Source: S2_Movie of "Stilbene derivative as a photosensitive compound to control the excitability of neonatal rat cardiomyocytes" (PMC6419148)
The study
The authors grow confluent layers of neonatal rat ventricular cardiomyocytes and test how c-TAB, a light-sensitive stilbene compound with trans and cis forms, affects the cells' electrical excitability. They image layers before and after adding the compound, after near-UV light (365 nm), and after washout.

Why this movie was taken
It belongs to a four-movie series (S1 to S4) on trans-c-TAB: control, 50 µM c-TAB, UV on the right part of the layer for 1 min, then washout. By file order this should be the c-TAB step before UV, but the file has no descriptive caption. The vertical brightness boundary could mean it comes from a later step; its cause is not stated. Cells are loaded with Fluo-4, a calcium dye that brightens when calcium rises, so a passing excitation wave would appear as a moving brightening. Single greyscale field through a macro-view microscope; the methods give acquisition at 50 frames per second. No clock or scale bar; playback timing unknown.

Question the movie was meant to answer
Is there any wave-like calcium activity in the layer under this condition, and if so, where does it occur and how does it travel?

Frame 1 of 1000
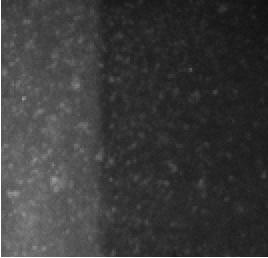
The neonatal ventricular cardiomyocytes form a confluent sheet that behaves as one excitable tissue. When one cell fires, sodium channels depolarise it, L-type channels admit calcium, and ryanodine receptors release more from the sarcoplasmic reticulum. Gap junctions pass current to neighbours, so excitation spreads as a wave, and Fluo-4 reports the calcium rise that follows each action potential. SERCA and sodium-calcium exchange then clear the calcium. Trans-c-TAB is being tested for whether it blocks this chain, probably by suppressing the ionic currents behind the upstroke, and whether light-driven conversion to the cis form relieves the block.

In this frame the layer shows no curved wavefront or graded recovery tail. Scattered brighter spots, probably rounded or heavily loaded cells, lie on both sides of a straight edge, with higher signal on one side. Cells would not be expected to arrange themselves along so straight a line, and the record filed first in the series, presumably the control, has an edge at nearly the same place. The edge therefore probably belongs to the illumination or optics, and need not come from c-TAB, UV bleaching or a calcium front. The sheet could be quiescent or simply between beats; only a brightening that moves from cell to cell would show conduction, and whether it crosses the edge is the key test.

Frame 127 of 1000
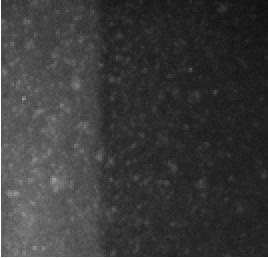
Single cells are still cycling calcium, but the sheet does not conduct over this interval. About ten scattered cells on both sides of the edge give brief Fluo-4 rises of a few percent, each at its own time and without recruiting neighbours; one on the dimmer side rises near frames 21 and 67, one on the brighter side near frame 25. Because a transient stays within one cell, calcium release works there while spread to neighbours fails. They may be self-firing cells, or cells releasing calcium spontaneously from the sarcoplasmic reticulum.

At 50 frames per second this covers about 2.5 s. The presumed control record carries waves every 2.6 to 3.9 s, so the lack of one here is not yet telling. The edge stays fixed, which rules out a travelling calcium front. Trans-c-TAB suppressing the upstroke currents would fit, but so would a pause between waves, and calcium cannot say which channel is involved.

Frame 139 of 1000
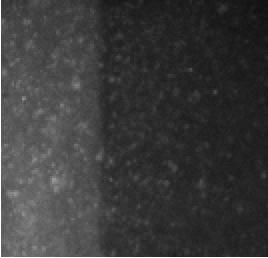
The cardiomyocyte sheet stays quiet as a tissue while a few single cells are in mid-transient. Two cells on the dimmer side reach their Fluo-4 peak here, near frames 133 and 139, and a third that fired earlier is rising again, yet the cells around them stay level. These rises belong to separate cells firing on their own, with no wavefront linking them.

If the movie keeps the 50 per second acquisition rate, this interval is only about 0.24 s. A conducted wave, with its fast Fluo-4 rise and slower decay as SERCA and sodium-calcium exchange clear calcium, should have been caught at some phase. It is still much shorter than the spacing between waves in the presumed control record, so a resting gap would look the same. The steady layer-wide signal gives no sign of cells overloading with calcium here.

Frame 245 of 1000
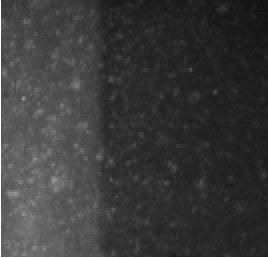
The cardiomyocyte sheet still carries no wave, but isolated cells keep firing. Over these 2.1 s, at 50 frames per second, about six cells on both sides of the edge show a Fluo-4 rise and decay, including one just on the dimmer side of the edge near frame 177. The dimmer-side cell that fired early repeats near frames 141 and 193. None of them acts as a pacemaker for the sheet, because no neighbour follows.

The wave-free record now reaches 4.9 s, longer than the 2.6 to 3.9 s between waves in the presumed control record, so at least one wave would have been expected at that rate. Suppressed propagation under trans-c-TAB is therefore a reasonable reading, though a slower or absent pacemaker remains possible. The cells do not visibly shift, though small twitches could escape at this magnification. Because both sides behave alike, the edge marks no functional difference.

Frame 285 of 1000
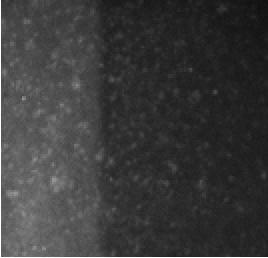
The cardiomyocyte sheet remains without a wave, while three separate cells show Fluo-4 transients near frames 259 to 261: two on the brighter side and one on the dimmer side. They lie far apart with level cells between them, so this looks like coincidence and no front connects them. One of the brighter-side cells also fired near frame 115, an interval of about 2.9 s at 50 frames per second, so it has its own slow rhythm.

The record without a wave now spans almost 6 s, time for one or two waves at the rate of the presumed control record. That makes a simple gap between waves unlikely. Trans-c-TAB could have left most of the layer unable to carry excitation, but a layer with no effective pacemaker would look similar. A wave as large as the control's should stand out on the brighter side and next to the edge; far into the dimmer side even the control's waves fade, so the evidence there is weaker.

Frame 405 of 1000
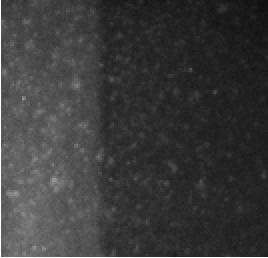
The cardiomyocyte sheet is still not conducting, although about ten single cells fire over these 2.4 s at 50 frames per second. One of them, at the edge itself, rises near frame 305; others follow on both sides at unrelated times, and each transient stays within its cell. The early-firing dimmer-side cell has meanwhile fallen silent.

The wave-free record now reaches about 8 s, time for two or three waves at the presumed control's rate, so a loss of propagation is more likely than a slow beat. In neonatal rat cardiomyocytes the related compound azoTAB, in its trans form at 100 µM, cut sodium and calcium currents by about 60% and raised potassium current, which lowered the calculated safety factor for conduction from 1.80 to 0.15 (PMC4807758). If c-TAB acts similarly, an occasional cell could still fire without passing enough current through gap junctions to bring its neighbours to threshold. Fluo-4 cannot give their membrane potential.

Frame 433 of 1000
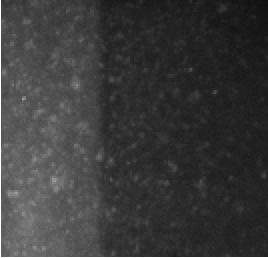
The cardiomyocyte sheet shows no conducted calcium wave over this 0.56 s at 50 frames per second, but two nearby cells just on the dimmer side of the edge show Fluo-4 transients near frames 407 and 411. The pair could be linked, but each of them has also fired without the other, and the cells around them stay level, so coincidence is as likely.

The out-of-step firing bears on mechanism. Cells that fire alone while the rest of the layer is silent fit failed spread, either because neighbours have become hard to excite, as suppressed inward current under trans-c-TAB would predict, or because coupling is weak. Lone cells of this kind also flash in the presumed control record, outside the area its waves clearly reach, so they are probably weakly coupled cells that self-fire with or without the drug. They therefore show that calcium release still works, but they do not tell reduced excitability from uncoupling.

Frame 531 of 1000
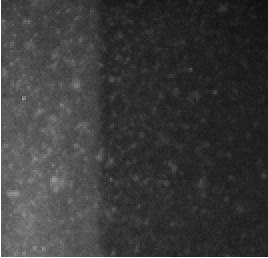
The cardiomyocyte sheet stays without a wave on both sides of the edge. At 50 frames per second this adds about 2 s, during which a handful of single cells rise and decay on their own, among them dimmer-side cells near frames 451, 479 and 519 and a brighter-side cell near frame 439. None recruits its neighbours, and the wave-free record now reaches about 10.6 s, time for about three waves in the presumed control.

The shared loss of waves fits bath-applied trans-c-TAB acting on the whole layer, and gives no sign that one region has been released from block by UV. It does not exclude UV exposure, because a region with recovered excitability would still need a pacemaker or stimulus strong enough to drive it. Lone firing cells are present on both sides, yet none of them starts a wave.

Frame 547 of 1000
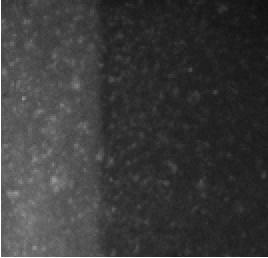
The cardiomyocyte sheet carries no wave here. At 50 frames per second this adds only 0.32 s, yet one cell far into the dimmer side reaches its Fluo-4 peak near frame 535. It fired near frame 319 and in the opening 2.7 s as well, so it cycles every few seconds, while the cells around it stay level. A brighter-side cell with a rhythm near 2.8 s is rising again as the interval ends.

The interval is shorter than the spacing between waves in the presumed control record, so it mainly extends the wave-free record to about 10.9 s. Rhythmic single-cell transients without recruitment fit cells that self-fire but cannot drive their neighbours. Calcium sparks, the tiny local ryanodine-receptor releases seen in other cardiac preparations, would be far too small to resolve at this magnification.

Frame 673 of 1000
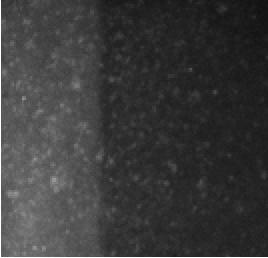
The cardiomyocyte sheet still carries no wave, while about ten single cells on both sides of the edge fire at their own times during these 2.5 s at 50 frames per second. The rhythmic brighter-side cell peaks near frame 553, and cells beside the edge peak near frames 571 and 603, each without recruiting its neighbours. The wave-free record reaches roughly 13.4 s, time for four or so waves at the presumed control's rate.

The lone transients also bear on injury. Dying cardiomyocytes typically overload with calcium and contract, or leak dye as their membranes fail. Here the transients rise and return to baseline within about a second, so the firing cells can still release and clear calcium, and the rest hold a steady signal. There is no sign of acute injury, although 13 s is too short to exclude slow damage in the silent cells. Recovery of conduction in the same layer after washout would separate reversible suppression from lasting harm.

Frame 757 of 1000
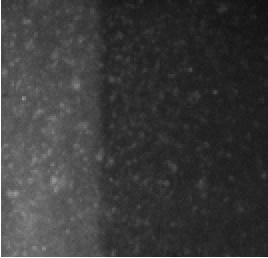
The cardiomyocyte sheet stays without a wave. At 50 frames per second this adds about 1.7 s, and several well-separated cells show Fluo-4 transients between frames 677 and 701. One is the dimmer-side cell that fired repeatedly at the start and then stayed silent for more than 8 s. These cells lie on both sides of the edge with level cells between them, so their similar timing is not a front. The wave-free record reaches about 15 s.

The absence of waves also argues against re-entry, in which a wave circles back into recovered tissue and sustains itself without a pacemaker. One spontaneous rotor mapped in a neonatal rat monolayer re-excited its path every 255 ms (PMC4452796), so one sweeping this field would have recurred many times. Re-entry needs tissue that can conduct, so its absence is compatible with trans-c-TAB suppressing excitability, though an excitable layer in which no wave was started would also have no circulating wave.

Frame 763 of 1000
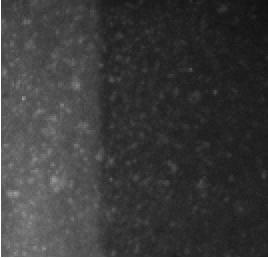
The cardiomyocyte sheet stays without a wave. At 50 frames per second this interval is only 0.12 s, shorter than the rise of the single-cell transients seen so far, which take about 0.4 s to peak and a further 0.8 s or so to decay. No cell gives a distinct new peak, and no change passes between neighbours.

So brief an interval adds little to the roughly 15 s already seen, but the whole record bears on how complete any block would be. Trans-azoTAB, a related compound, slows excitation waves in neonatal cardiomyocyte layers as well as suppressing spontaneous activity (PMC4807758), and a slowed wave would linger in the field and be easier to catch. None has been seen, so if trans-c-TAB is responsible, it has probably stopped propagation rather than merely slowed it, leaving lone cells that fire without spread. A layer of weakly coupled cells with no strong pacemaker would still look the same.

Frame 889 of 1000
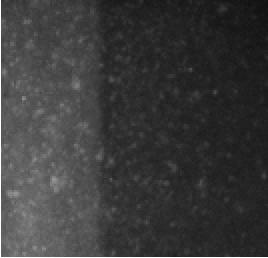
The cardiomyocyte sheet stays without a wave. At 50 frames per second this adds about 2.5 s, in which several lone cells fire, including one just on the dimmer side of the edge near frame 787, one farther into that side near frame 797 and the rhythmic brighter-side cell near frame 805. None recruits its neighbours, and the wave-free record reaches nearly 18 s.

The persistence of this state bears on the imaging light itself. Stilbenes generally switch in the near-UV, whereas Fluo-4 is usually excited with blue light, so imaging should convert little trans-c-TAB to cis. If trans-c-TAB is what stops the spread, the absence of any emerging wave fits a block that imaging does not visibly relieve. A layer in which no wave is started would look the same, so this is consistency rather than proof.

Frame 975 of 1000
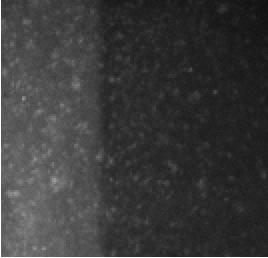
The cardiomyocyte sheet ends this stretch still without a wave. At 50 frames per second it covers about 1.7 s, and half a dozen lone cells on both sides of the edge rise and decay. Four of them peak within frames 937 to 945, but they sit far apart, have not fired together before, and leave the cells between them level, so no front links them. Across roughly 19.5 s there is no conducted calcium wave and so no origin, direction or speed to assign.

The simplest reading remains that trans-c-TAB stops excitation from spreading, while a sparse set of cells still self-fires. Over the same length of time, the presumed control record carries seven waves. The edge does not need a drug or UV explanation, because that control has it too, and it is therefore no evidence that this is a post-UV state. Whether the loss of waves is reversible needs a washout record of the same layer.

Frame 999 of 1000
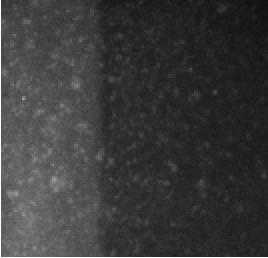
The cardiomyocyte sheet is still without a wave at the end of the record. At 50 frames per second this last stretch lasts about 0.5 s, and a single dimmer-side cell that has fired several times before peaks again near frame 979. Its neighbours, the bright cluster and the cells along the edge keep their level, so no rise passes between cells.

Over about 20 s, then, the layer shows no wave-like calcium activity, only single-cell transients in about two dozen scattered cells on both sides of the edge. This fits trans-c-TAB lowering excitability, probably through reduced inward current or increased potassium current, so that a lone firing cell cannot bring its neighbours to threshold. The movie cannot identify the channel, exclude weak coupling, or tell whether any pacemaker was driving this layer. Weak waves far into the dimmer side could still be missed.

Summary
In a coupled layer of neonatal ventricular cardiomyocytes, sodium current drives the upstroke. L-type calcium entry then triggers ryanodine-receptor release, gap junctions pass current onward, and SERCA and sodium-calcium exchange clear the calcium. Fluo-4 would show each passing action potential as a moving rise and slower decay.

Here the layer carried no wave from frame 1 to frame 999, about 20 s if the file keeps 50 frames per second, but it was not silent. About two dozen scattered cells on both sides of the boundary gave some 80 brief transients, usually 2 to 9% in size, rising over about 0.4 s and decaying over about 0.8 s. Each stayed within one cell. Several repeated every few seconds; one kept a rhythm near 2.8 s. The cells kept their positions, with no visible contraction or sustained layer-wide calcium rise. The straight boundary never moved, so it is not a calcium front.

The loss of waves fits trans-c-TAB suppressing excitability so that lone firing cells cannot recruit neighbours. Work on trans-azoTAB, with reduced sodium and calcium currents, increased potassium current and a lower conduction safety factor (PMC4807758), makes this plausible, but this movie does not measure currents.

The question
There was no wave-like calcium activity, so there is no origin, path or speed to report. The answer is firm on the brighter side and beside the boundary, where a wave half the size of those in the presumed control would have been detected. Far into the dimmer side even the control's waves fade, so a weak wave there could be missed.

The causal question is answered only partly. Over the same number of frames, the record filed as S1, presumably the control, shows seven waves 2.6 to 3.9 s apart, so this kind of layer can beat without the drug. The record filed as S3 shows the same cells as S1 and small waves around the boundary. The cells here could not be matched to either, so this may be another field or layer, and the experimental step rests on file order. What started the control's waves is not shown.

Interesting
First, isolated cells fire while the sheet does not. Similar lone cells also flash in S1 and S3, including away from the waves, so they are probably not produced by the drug. They may be weakly coupled, self-firing cardiomyocytes or cells with spontaneous sarcoplasmic release; calcium oscillations in other myofibroblasts took over a minute per cycle (PMC3653915), which fits these poorly. I am confident of the transients, not of the cell type. Recording voltage with calcium, followed by troponin, vimentin and connexin-43 staining, would separate these.

Second, the boundary is also present in S1 and S3 at the same place, so it probably comes from illumination or optics. UV bleaching, c-TAB absorption and lower resting calcium are not needed to explain it. Confidence is fairly high; imaging a uniform fluorescent slide would test it.

Third, the failure seen is of spread, since initiation and calcium release persist in some cells. Neighbours that are hard to excite and poor coupling would look alike. Confidence in failed spread is moderate, because these cells may never have been well coupled. Stimulating at increasing strength while recording voltage, and measuring dye transfer between cells, would distinguish the two.

